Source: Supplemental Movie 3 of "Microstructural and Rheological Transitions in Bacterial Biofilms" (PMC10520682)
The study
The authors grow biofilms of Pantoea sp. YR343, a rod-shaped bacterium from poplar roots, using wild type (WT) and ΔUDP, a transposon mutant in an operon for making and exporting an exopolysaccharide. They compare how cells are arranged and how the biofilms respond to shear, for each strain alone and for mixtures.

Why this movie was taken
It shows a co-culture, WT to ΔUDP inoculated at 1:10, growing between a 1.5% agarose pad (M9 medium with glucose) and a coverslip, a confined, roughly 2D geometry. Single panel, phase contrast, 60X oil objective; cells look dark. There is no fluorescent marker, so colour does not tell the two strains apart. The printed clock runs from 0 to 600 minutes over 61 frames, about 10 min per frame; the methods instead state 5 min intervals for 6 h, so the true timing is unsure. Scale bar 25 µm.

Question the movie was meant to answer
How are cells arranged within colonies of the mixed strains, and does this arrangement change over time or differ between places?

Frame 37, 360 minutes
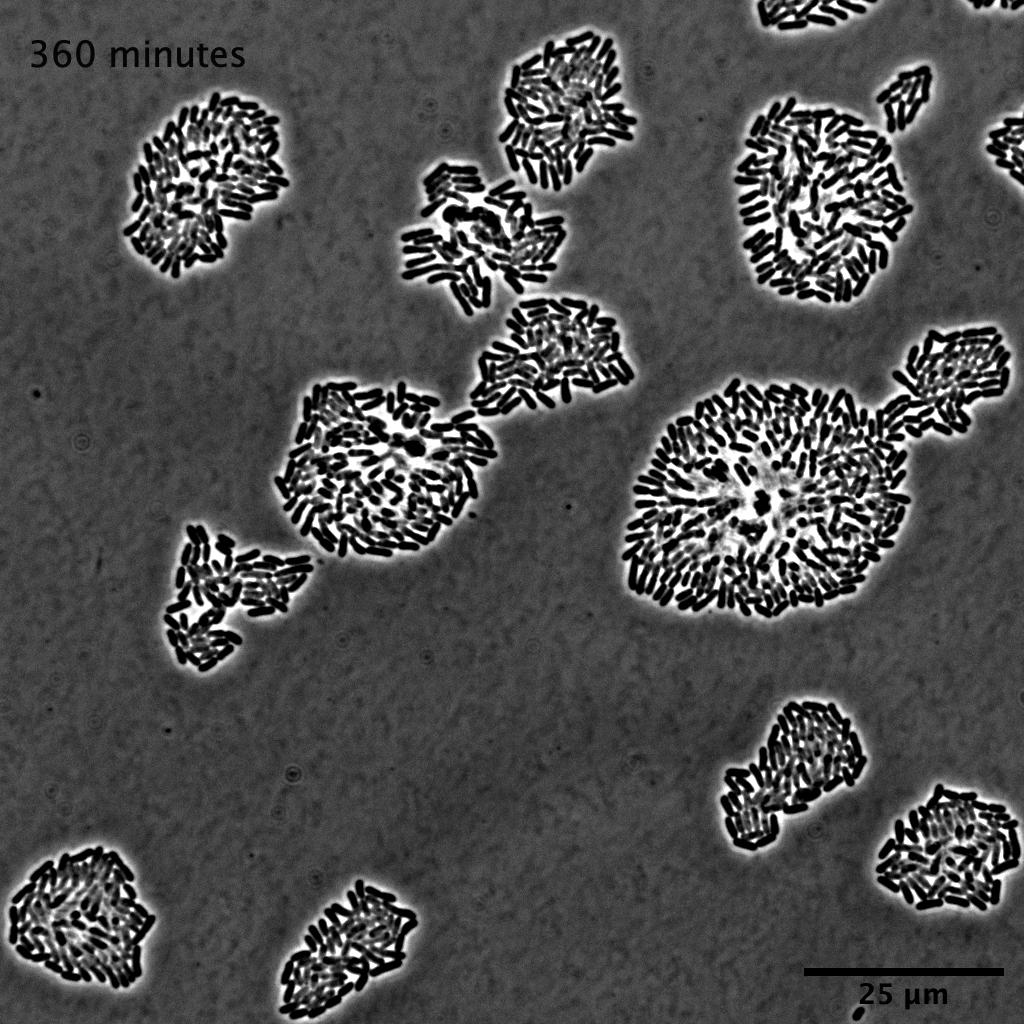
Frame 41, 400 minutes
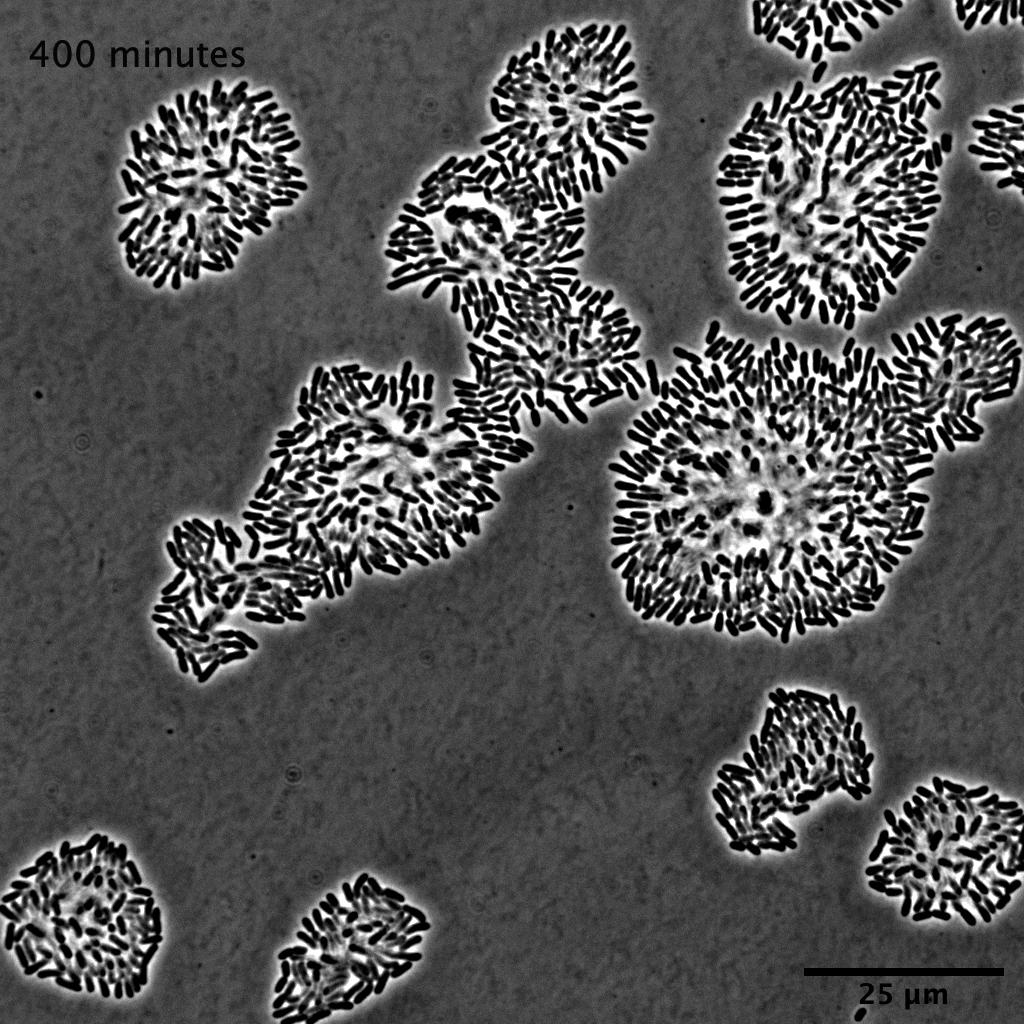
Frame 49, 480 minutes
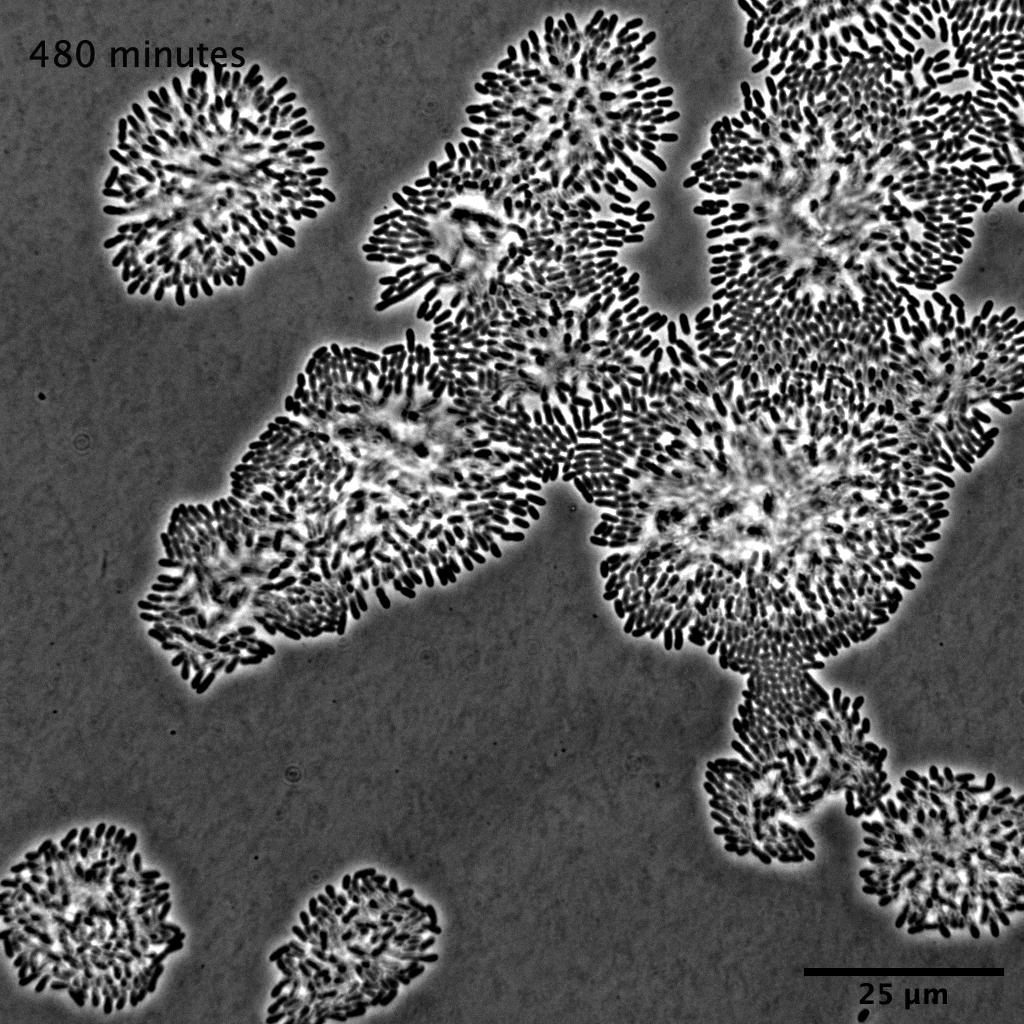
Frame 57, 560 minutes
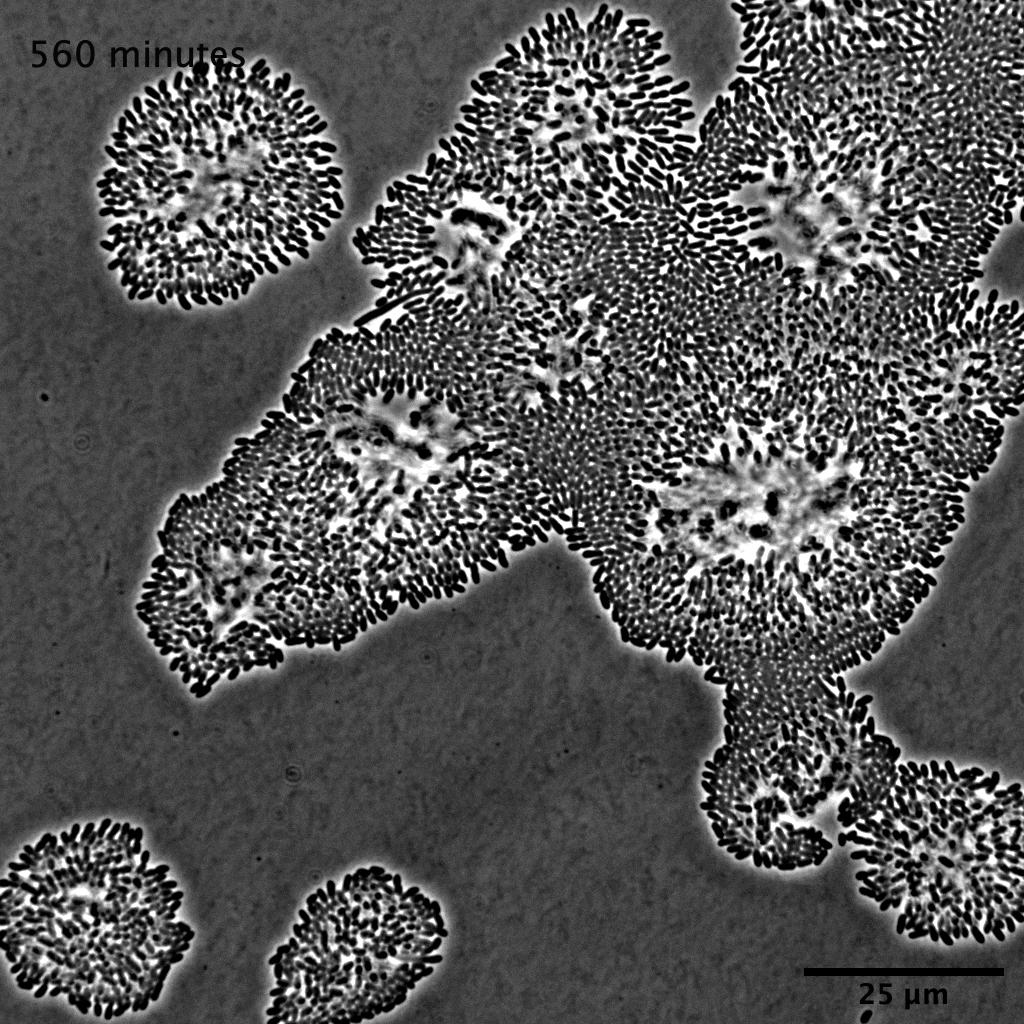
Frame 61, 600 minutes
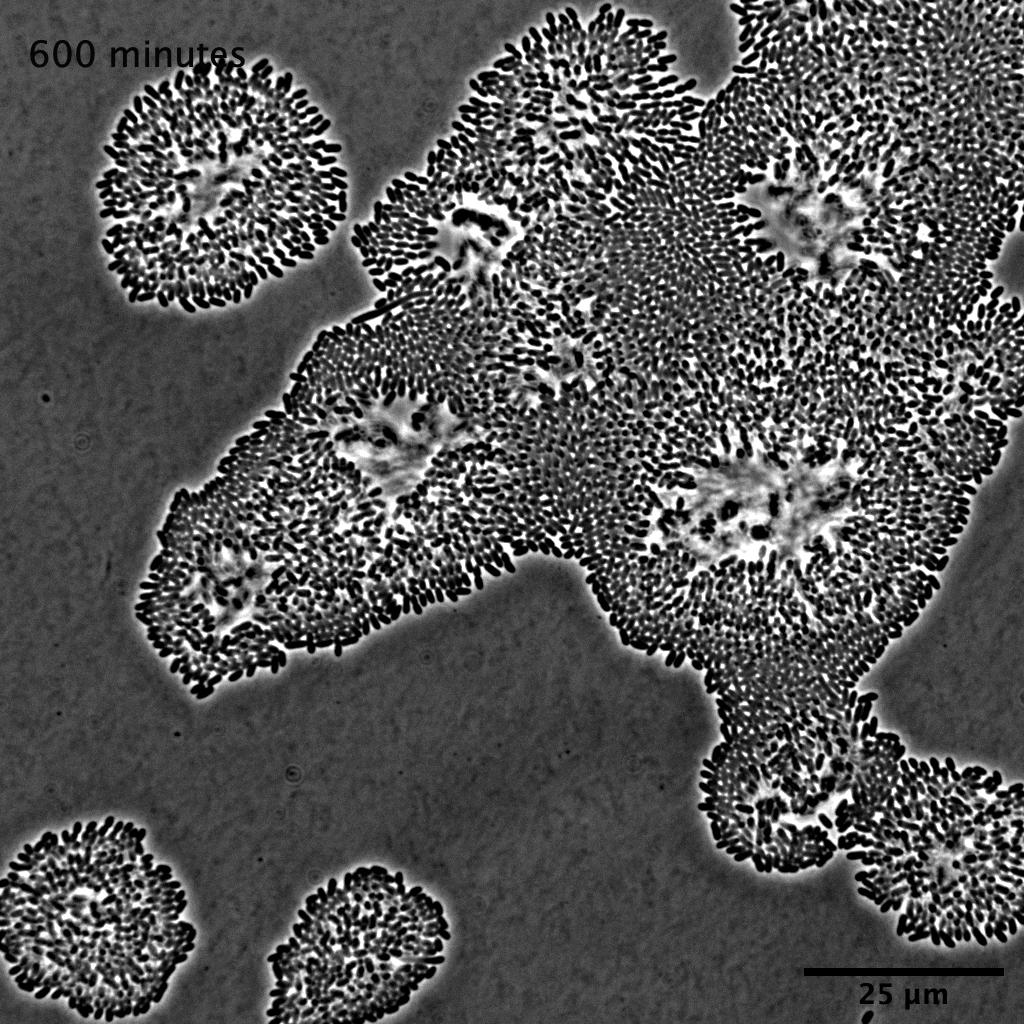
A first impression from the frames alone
Blocked seams convert from long rods to a dense lattice of short profiles. Seen: where opposing rims meet, long interlocked rods are replaced within a few frames by a tightly packed, fairly regular mosaic of short profiles, and each new seam converts some time after it closes. Inference: lateral compression probably tips rods upright, so each seam becomes a line of verticalization at the colony edge rather than the centre, where it is usually described. The rods also shorten late on free rims, so smaller cells and lost contrast in close packing may contribute.

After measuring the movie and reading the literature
Bacteria shorten everywhere, not only at seams
Where bacterial colonies run into one another, long rods give way to crowded short profiles, but cells shorten across the whole field and the counts fit cells dividing faster than they lengthen better than cells simply standing on end.

The movie shows wild-type and exopolysaccharide-poor Pantoea spreading under an agarose pad until colonies collide. The first reader saw each seam turn from long rods into a dense lattice of short profiles and proposed that rods tip upright there.

Two limits come first. No height data exist, so tilt cannot be tested directly, and no marker tells the strains apart. And the control that a seam-specific effect needs, unmerged colonies at matched depth, went mostly against it. Seams were shorter than all three such zones in only 4 of 11 cases at frame 54, and denser in 9 of 11 at frame 52 but 3 of 11 at frame 54.

The change at seams is nevertheless real to the eye, and in all 10 seam patches that I could track, profiles shortened. One of 15 seams kept fairly long rods. Conversion follows closure by a median of 6 frames with wide spread, and 12% of seam pixels never convert. But flat rods on free rims also shorten, 2.65 to 2.01 um, and unmerged colonies end with much the same profiles.

Tipping and dividing predict different things. In synthetic rods, tipping leaves the count about unchanged and cuts summed length by 29-35%; division raises the count and keeps the sum. In seam patches that move with the cells, count rose in 10 of 10 and summed length changed by x0.91 to x1.36; none showed the loss that pure tipping gives. Four of four usable patches in unmerged colonies behaved alike. Since expansion is slowing, I infer field-wide reductive division.

Some results go the other way. At the oval/large seam, length fell 31% while count rose only 14% and summed length fell 9%, so tilt or loss from focus may add there. Four of 10 seams had less summed growth than any unmerged patch. I therefore hold partial tilt at some seams at about 45%, and have withdrawn a general claim that elongation stops at seams.

In the companion movies, wild-type seams stay loose, and mutant seams are packed flat rods, with a mosaic seen before contact. They end early and are weak controls.

The paper describes islands surrounded by jammed mutant cells; its figure stops before these seams convert, and it does not discuss seams in what I read. Structural change at collision points was shown for E. coli under agarose. What is left is a modest, single-field case in which shortening is general and upright seams are not supported.

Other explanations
1) Rods tipping upright as main cause, about 20%. For: the 4 of 10 seams with flat or falling summed length, above all (8,12); some round dark profiles beside that seam; tilt is known under gel. Against: count rose in 10 of 10, no seam showed the summed-length loss of pure tilt, and unmerged colonies shorten alike; roundness does not discriminate since synthetic division gives 26% round. Partial tilt in some seams on top of division: about 45%, untested.
2) EPS-poor dUDP cells jammed around seams, as the paper suggests, about 10%. For: dUDP monoculture is gap-free, WT seams loose. Against: no strain marker; unmerged colonies densify too.
3) Optics or segmentation only, about 5%. For: contrast and segmented width fall with packing. Against: well-contrasted free-rim rods shorten; the synthetic control undercounts dense divided cells (391 of 471), so the rise in count is not oversegmentation there.

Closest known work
Nearest, passages opened: PMC4208374. E. coli colonies colliding under agarose; the move to a second layer often starts at the contact point, not the colony centres, in two focal planes and simulation. Same: pad confinement, structural change at a collision site, mechanical reading. Differs: invasion of agarose, single strain, no short-profile mosaic. The 'seam rather than centre' idea is thus already in print. What is left as new: counts and lengths at 10 tracked seams in one co-culture field, with shortening shared by unmerged colonies.
PMC8599862, passages opened: V. cholerae between glass and agarose, verticalized core and radial rim from compression, with 3D data. Same: radial rims under gel. Differs: core, not seams; true tilt measured.
PMC13018629, abstract opening only: E. coli and Salmonella cell volume falls to stationary phase; liquid culture.
PMC6180060, abstract opening only: E. coli monolayer as active nematic; single colonies.
PMC11754464, abstract opening only: layer formation in motile Myxococcus.

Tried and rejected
Seam-specific shortening: rejected (4 of 11 seams at f52 and at f54). Consistent density lead at seams: withdrawn after depth matching (9 of 11 at f52 but 3 of 11 at f54). Elongation blocked at seams in general: withdrawn (4 of 10); it had rested on two patches and one comparison patch. Roundness as tilt: does not discriminate. Intensity as tilt: unusable, contrast falls with packing. The left-colony seam box was misplaced and replaced by the automatic seam (11,13). Other movies as timed controls: not matched.

